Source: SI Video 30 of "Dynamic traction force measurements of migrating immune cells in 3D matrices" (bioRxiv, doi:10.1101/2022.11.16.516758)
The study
The authors develop software (Saenopy) that computes the forces cells exert on a 3D fibre gel from how the gel is displaced, and apply it to several cell types, including NK92 cells, a human natural killer cell line.

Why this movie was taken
Most of their measurements use confocal reflection images of the collagen; this one uses only bright-field image stacks. An untreated, unlabelled NK92 cell is embedded in a 1.2 mg/ml collagen gel (Batch C) at 37°C and 5% CO2, with a 20x air objective. Left ("Projection"): maximum intensity projection of 40 µm height around the cell, with arrows for matrix displacement between consecutive stacks; arrow colour gives size, from 0 (dark blue) to 1 µm (dark red). Right ("Single Image"): one image plane, no arrows. Stacks are 30 s apart; the clock is at top right. Scale bar 25 µm. The movie also includes a forward-backward sequence of an image pair taken 30 s apart, so some motion there is repeated and reversed.

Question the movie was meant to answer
Can matrix displacements around a cell be measured from bright-field images, and if so when, where and in which direction do they occur relative to the cell's shape and position?

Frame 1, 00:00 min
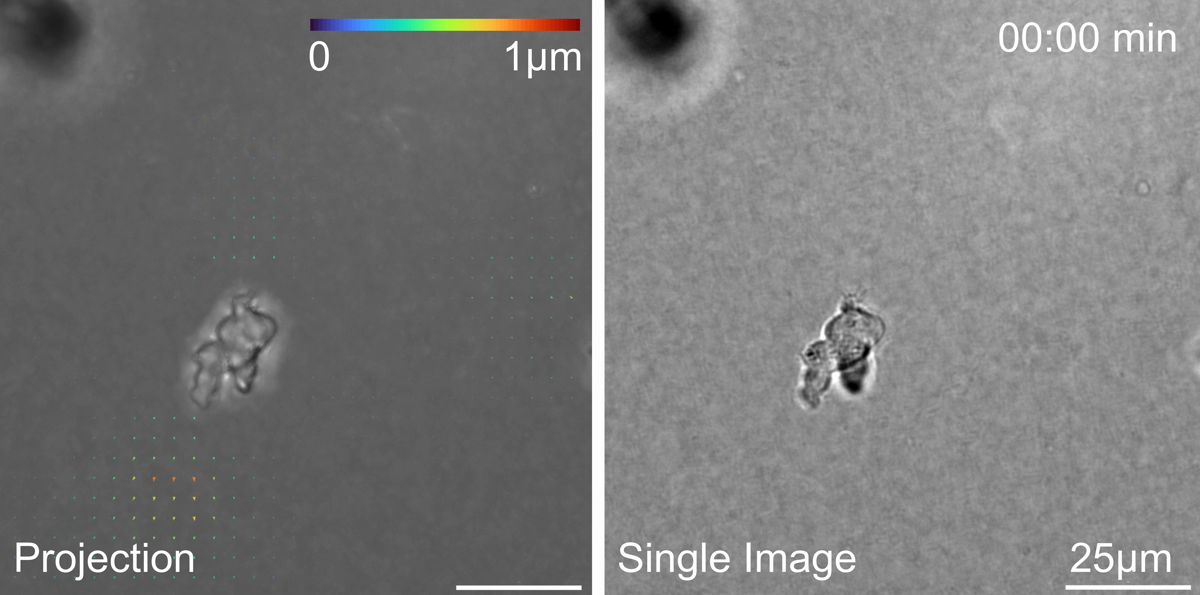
A natural killer cell sits irregularly shaped in a mesh of collagen fibres, and the gel around one end is already moving. NK cells patrol tissue for infected or malignant cells, and in 3D matrices they generally move amoeboid-fashion: actin pushes out the front, while myosin contracts the cortex and rear to bring the stiff nucleus through narrow pores. Many immune cells do not need integrin adhesion to move productively through 3D tissue (PMC10232366), so strong pulling is not expected. Here the gel itself is the force sensor, since its fibres shift when the cell pulls or pushes. Each arrow compares stacks 30 s apart and describes the half-minute that starts at the displayed time; a steady pull would leave no arrows.

At this moment the cell is about 25 µm long, with a rounded main body, a narrow neck carrying fine projections at one end and two lobes at the other. The indentations between lobes may mark where fibres squeeze it, though bright-field does not resolve the mesh. Matrix movement is modest: on the colour scale about 0.4 µm beyond the neck and up to about 0.7 µm some 15 µm past the lobed end, where the arrows seem to point away from the cell. Those colour values are best read as upper limits, since the gel texture in the single plane shifts less. Pulling and relaxation cannot yet be separated, a patch far to the side may be noise, and which end leads is still open.

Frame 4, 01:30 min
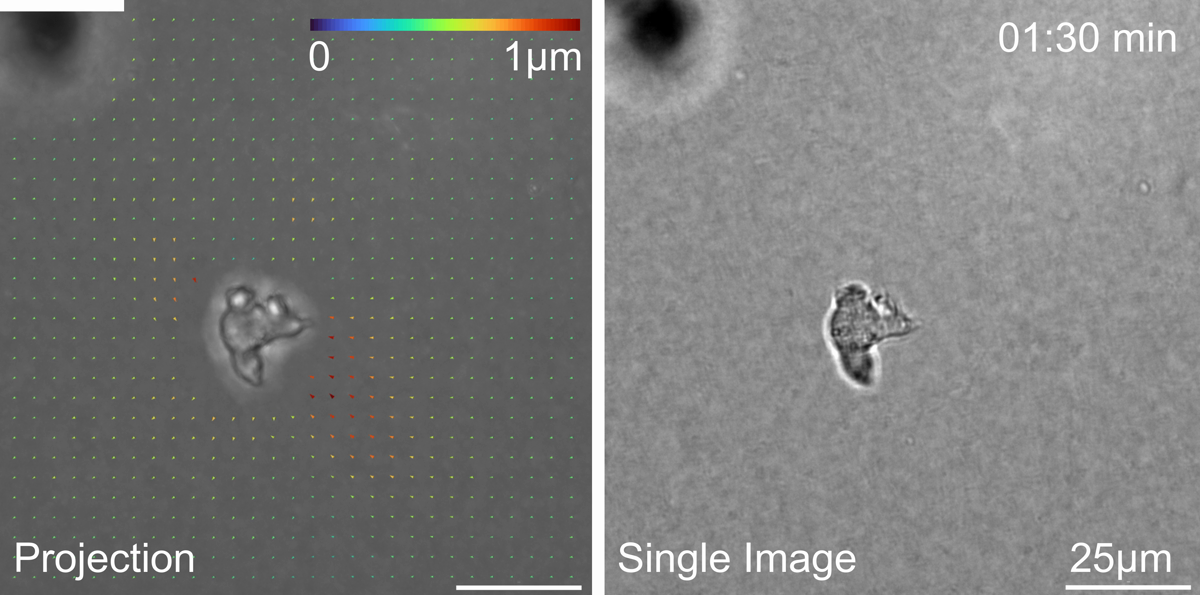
The cell swaps protrusions and begins to tug on the gel before it has gone far. Within 30 s the longer lobe shortens to a small bulge. By 01:00 a thin side projection remains there, and by 01:30 it is gone, while a pointed process extends several micrometres on the opposite side. The body has moved only about 2 µm, so this looks like probing rather than migration.

From 01:00 the gel beyond the persistent tapered lobe moves away from the cell, while gel past the opposite end moves toward it. Because both shifts run in much the same direction, pushing, recoil after a pull and a small residual drift are all possible. At 01:30 the strongest arrows lie beside and below the new process and point mostly toward the cell. Probably the process has gripped collagen and actomyosin is starting to contract against it, although adhesion is not visible here.

This pull is weak in the image plane. The colour scale reads about 0.5 µm across the whole field and up to 1 µm beside the process, but the gel texture itself shifts by only about 0.1 µm, so the colours here overstate in-plane movement and only the local excess can be credited to the cell.

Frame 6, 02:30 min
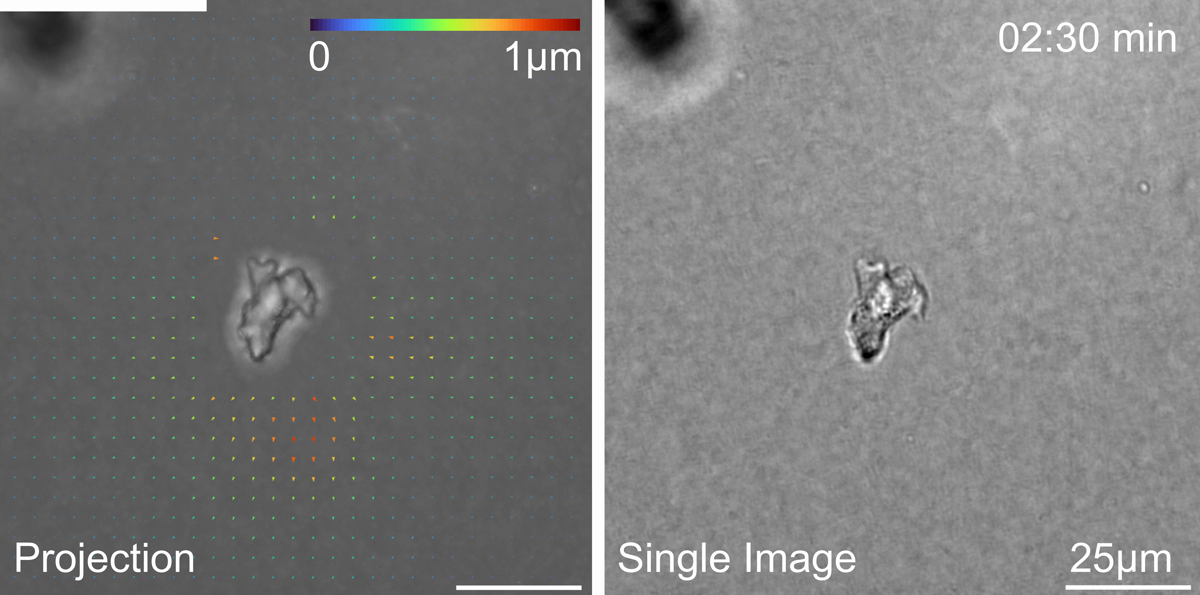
The cell pulls its surroundings inward while it advances, which settles its polarity: the ruffled, branching end leads and the tapered lobe is the rear. At 02:00 the side process has given way to a thin, frilled protrusion, and over the next 30 s fibres on both flanks, diagonally ahead and behind the tail all move toward the cell. The gel texture shifts inward by about 0.1-0.2 µm on most sides, a smaller value than the colours suggest but far above the background. Inward motion from several sides points to whole-cell contraction, probably actomyosin acting through gripped or entangled fibres; pushing would drive the gel outward.

By 02:30 the front has split into two lobes, while the body narrows and the rear tip has moved forward about 5 µm since 01:30. About half of that advance comes before the strong pull and half during it, so the pull accompanies the advance rather than preceding it. Background specks hold still, so this is real movement.

The arrows at 02:30 show the next response: behind the tail the gel now moves away from the cell by about as much as it had moved inward. This looks like elastic recoil as the rear loosens its hold, though release itself is not visible.

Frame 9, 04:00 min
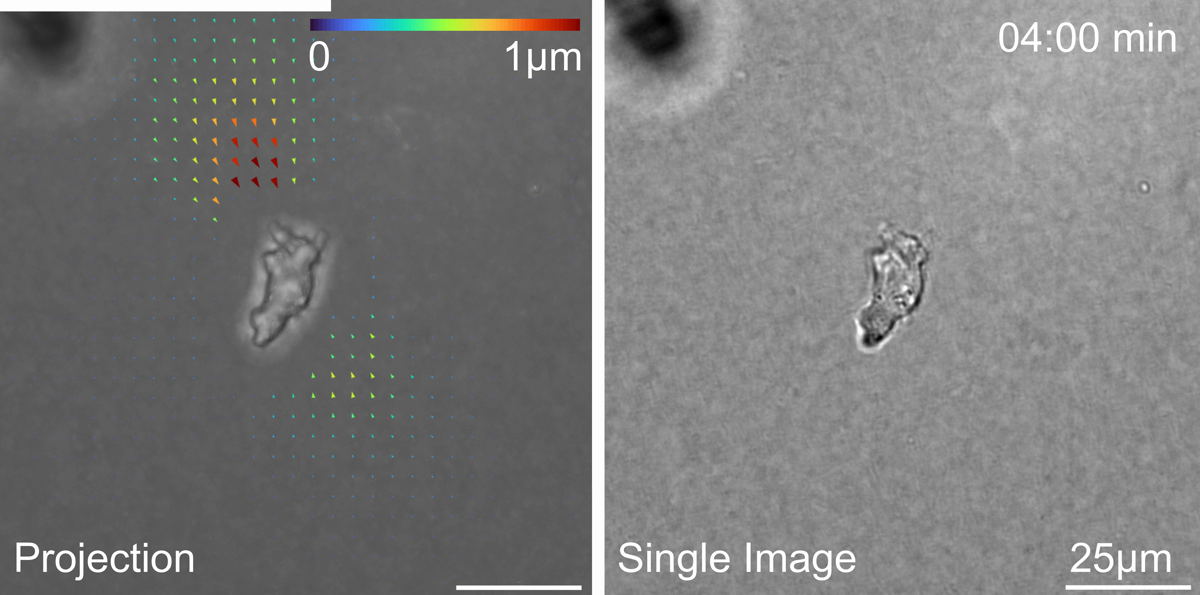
The cell switches its grip from its flank to its front and hauls on the collagen ahead of it. By 03:00 the forward lobe is gone and a hooked process reaches sideways, yet the arrows near it are weak, so traction there was either small or simply steady. By 03:30 that process has shrunk to a stub, and as the stub disappears over the next 30 s the neighbouring matrix moves away from the cell. The gel had moved inward on this flank during the 02:00 pull, so outward motion beside a withdrawing process fits elastic recoil after lost grip better than pushing, though detachment itself is not visible.

Meanwhile a new frilled front forms and lengthens by about 5 µm between 03:30 and 04:00, and gel ahead of it moves toward the cell in the same half-minute. The arrows at 04:00 show that pull growing, with colours at the top of the scale, while gel beside the rear also moves inward more weakly. Opposed motion at front and rear suggests contraction along the cell axis, probably by actomyosin. The front has advanced about 6 µm since 02:30 but the rear only 2-3 µm, so the cell has lengthened; the body has yet to catch up.

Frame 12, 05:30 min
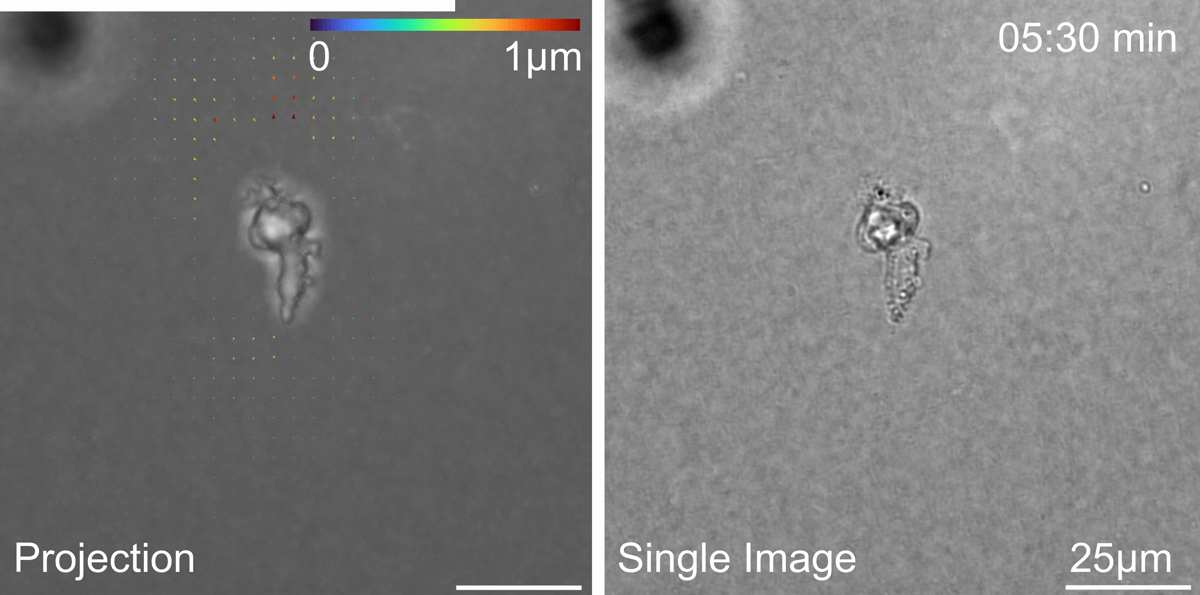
The cell moves its bulk through a tight spot while its rear is held, then lets go at the back. From 04:30 a rounded lobe swells beyond a notch in its side. The notch shifts only about 2-3 µm by 05:30, while the front, which had gained about 8 µm since 04:00, keeps extending, as expected if collagen holds the cell at a pore. By 05:30 most of the volume lies ahead of a narrow tail. Rear contraction probably drove it through, with the nucleus possibly inside the lobe, though neither is labelled.

The tail barely moves from 04:00 to 05:00, and on one flank the gel beside it is drawn inward throughout that minute. From 05:00 to 05:30 the same gel reverses, moving outward by about 0.3 µm on that flank, while the tail advances about 5 µm. Loading followed by reversal supports release of a rear grip, with the gel springing back. Recoil and tail advance fall in the same 30 s interval, so which comes first cannot be told.

At 05:30 the arrows ahead point outward, through either recoil or pushing by the lobe. They are short, and the gel texture moves little, so this event is weak despite its high colour values.

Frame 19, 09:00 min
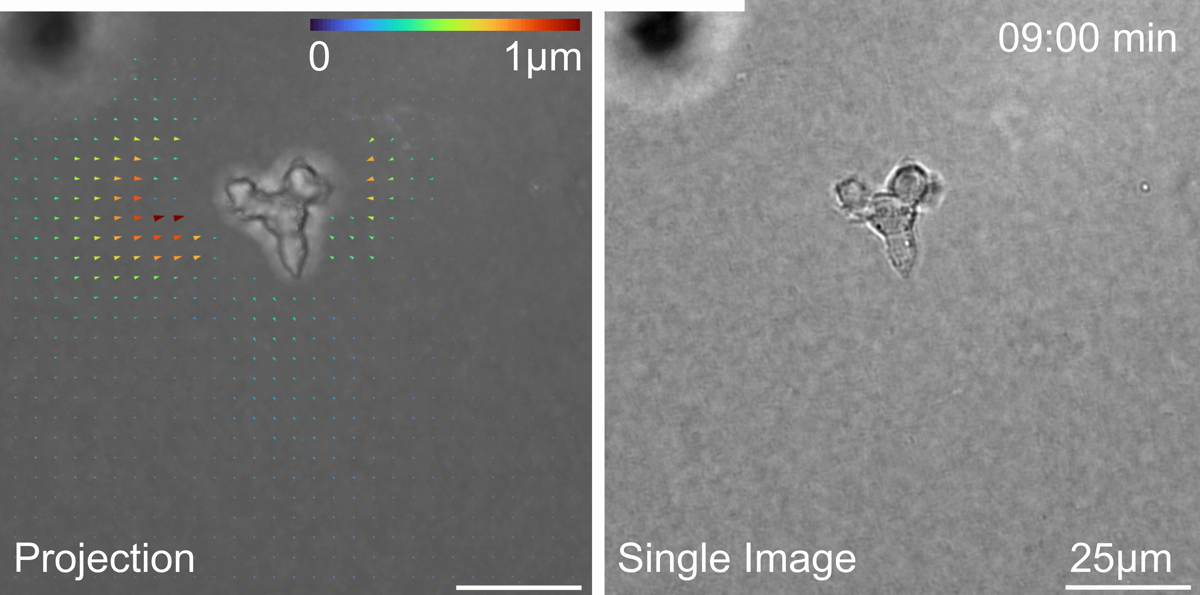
The cell stalls at a constriction, forks into two competing fronts, and then contracts between them. From 06:00 to 08:00 its waist stays within about 2 µm of one place, with a rounded mass just ahead of it and a swollen tail behind, as expected if a pore holds the cell body. By 06:30 the frilled front has spread sideways into a branch. Gel beside the branch moves toward the cell by about 0.3 µm from 07:00 to 07:30, as the branch extends, and back out by as much from 08:00 to 08:30, after the branch has shortened. Equal and opposite motion beside a shortening branch fits elastic recoil. Leukocytes can also push dense matrix aside with a central actin pool (PMC12307229), but nothing here requires it.

A second front buds beside the first at 08:00 and swells into a rounded lobe by 09:00. The arrows at 08:30 and 09:00 show gel moving inward ahead and on both flanks, reaching tens of micrometres into the gel, as expected when linked fibres transmit tension. These bouts probably reflect actomyosin contraction against gripped fibres.

The tail stalls from 07:00 to 08:00, then advances about 5 µm by 09:00 and the waist disappears, shortening the cell. In other leukocytes a forward nucleus probes for the larger pore (PMC12307229); here the choice remains open.

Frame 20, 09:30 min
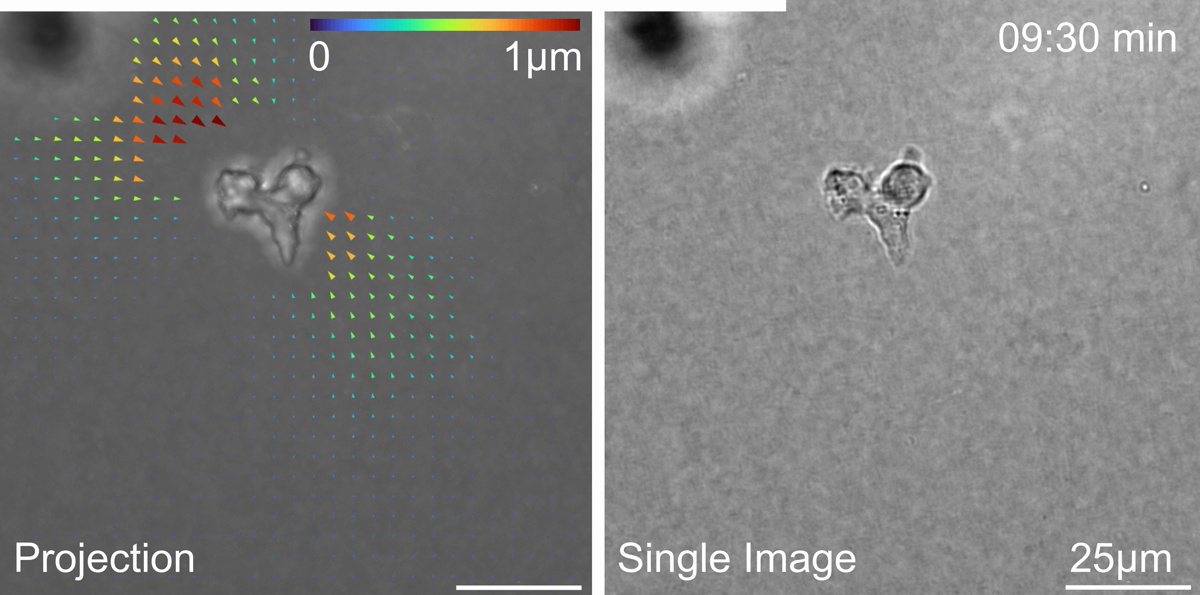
The cell continues the contraction begun at 08:30 but turns its axis, now pulling along a line from the side branch to the opposite rear flank. The arrows at 09:30 are the longest so far: over the coming 30 s gel diagonally ahead of the branch moves toward the cell, the gel texture there shifting by about 0.3-0.4 µm, while gel beside and behind the tail moves inward by about 0.25 µm. Opposed inward motion is what a contracting cell gripping at both ends should produce. Both signals fade with distance from the cell, which argues against stage drift or the dark, out-of-focus object as the source.

The branch has swollen and extended about 2 µm since 09:00 while gel beside it was being drawn in, so it probably holds the front grip. The rounded lobe carries a small new bud, yet gel ahead of it hardly moves; it may house the nucleus or be bleb-like, but neither is labelled. The tail has narrowed and advanced about 2 µm, suggesting that contraction is driving its contents forward. Neither front has yet been abandoned.

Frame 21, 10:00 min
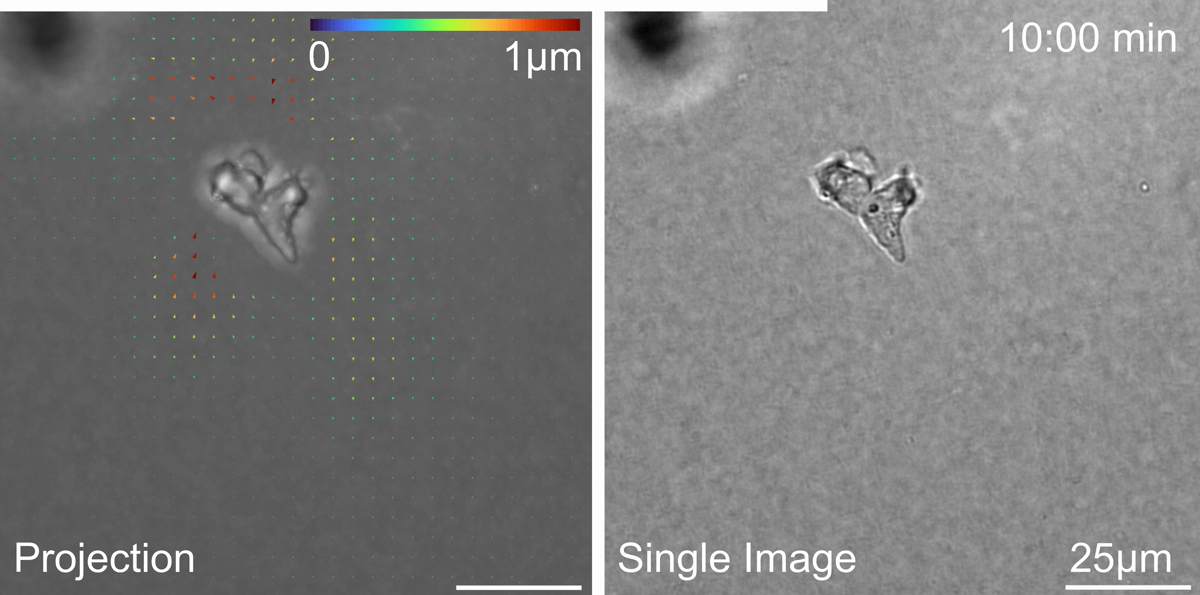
During the strong pull that began at 09:30 the cell shifts its bulk from the rounded lobe into the side branch, so the contest between fronts tilts toward the branch. Within 30 s the branch thickens and gains a rounded bud on its inner side, while the lobe shrinks to a narrower tip with fine projections. Because this happens while collagen ahead of the branch and behind the tail is being drawn in, contraction against that grip probably drove cytoplasm across, perhaps with the nucleus, though a change of focal height could exaggerate the swap.

The arrows at 10:00 show the pull levelling off rather than collapsing. Gel diagonally ahead of the branch and beside the tail now moves slightly away from the cell, while collagen below the branch moves inward by about 0.2 µm, suggesting that tension is redistributed to a new site. These shifts nearly cancel, so the surrounding gel, drawn in by about 0.35 µm since 08:30, stays drawn in. The tail tip hardly moves, consistent with a rear that is still held. The arrows are short, so their high colour values should not be read as a recoil as large as the pull before it.

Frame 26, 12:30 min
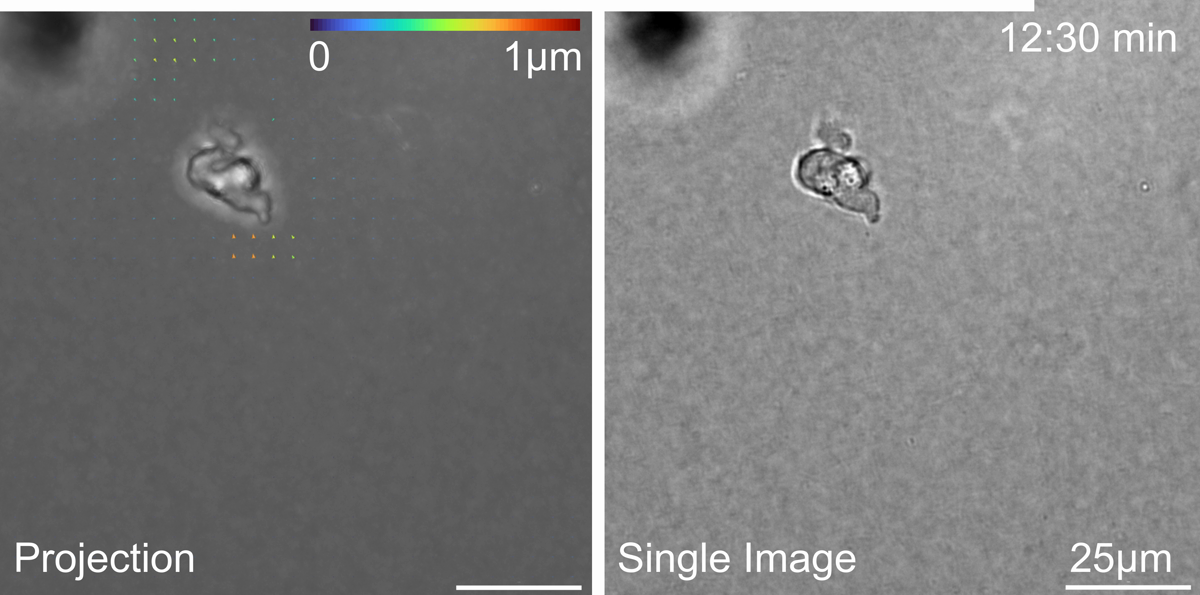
The cell settles its contest in favour of the side branch, then releases the gel on all sides and draws in its rear. By 10:30 the competing lobe is a ragged remnant and the branch has put up a knobbly projection, which lasts through 11:00 and is withdrawn by 12:00, leaving an oval body with a short tail. The 40 µm projection shows the same loss, so a focal shift is unlikely to explain it.

From 10:30 gel moves outward around the cell, weakly at first and most strongly from 11:30 to 12:00, when collagen ahead, beside the abandoned lobe and behind the tail moves outward together by about 0.1-0.2 µm. By 12:00 the surrounding gel is back almost where it was at 08:30, so the contraction was one episode of about 3.5 min and the collagen behaved elastically. Because the cell is becoming more compact, recoil from lost tension fits better than pushing. The tail advances about 7 µm between 10:30 and 12:00, as expected if rear grip weakened too, though adhesions are unlabelled.

The gel is quiet by 12:00. At 12:30 a new frilled bud appears, and a small patch of matrix behind the tail starts to move inward, possibly the start of another protrusion-and-pull cycle.

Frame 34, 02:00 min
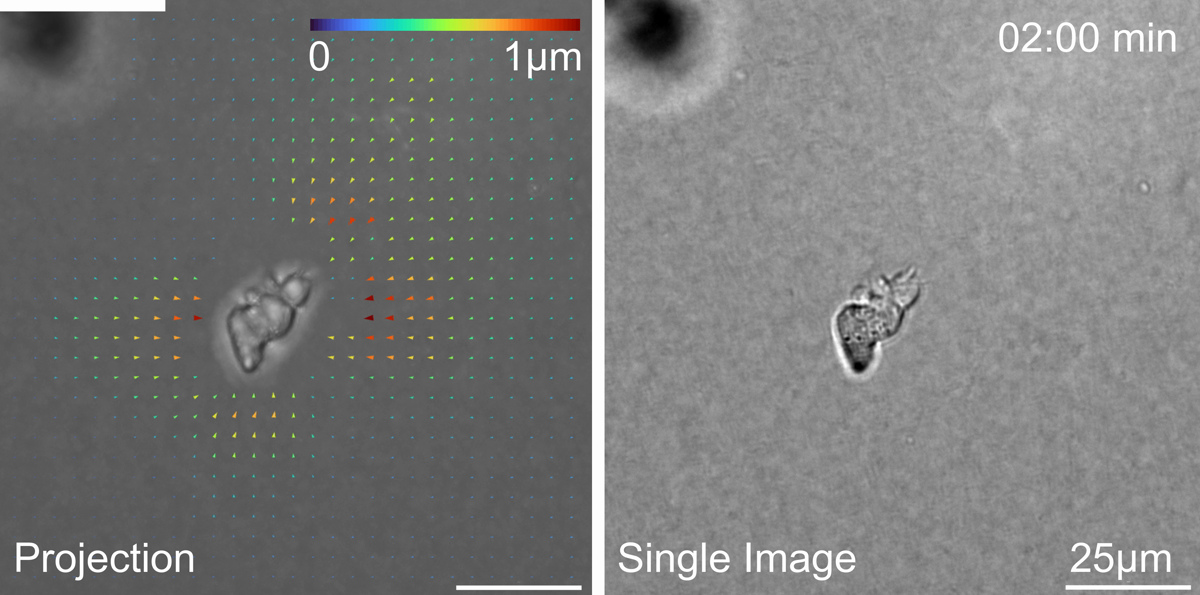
The cell rebuilds a broad front after its quiet spell, and does so while barely moving the gel. The bud first seen at 12:30 extends forward by 13:00. By 14:00 the front has fanned into frilled lobes, probably driven by actin, with a side process reaching about 5 µm outward, while the tail tapers and advances only about 2 µm. From 12:30 to 14:00 the gel texture shows no net inward or outward motion, so protrusion alone does not noticeably deform this matrix. At 14:00 long arrows ahead point toward the cell, suggesting that pulling resumes once the broad front is in place.

The clock then returns to 02:00, so this is a replay of the earlier pull; the cell has not jumped back. Collagen converges from both flanks, diagonally ahead of the front and behind the tail, fading over tens of micrometres. Uniform drift cannot make opposing motions, and pushing would drive gel outward. This is the pattern of whole-cell contraction, probably actomyosin pulling on gripped or entangled fibres, but as a repeat it adds no independent event.

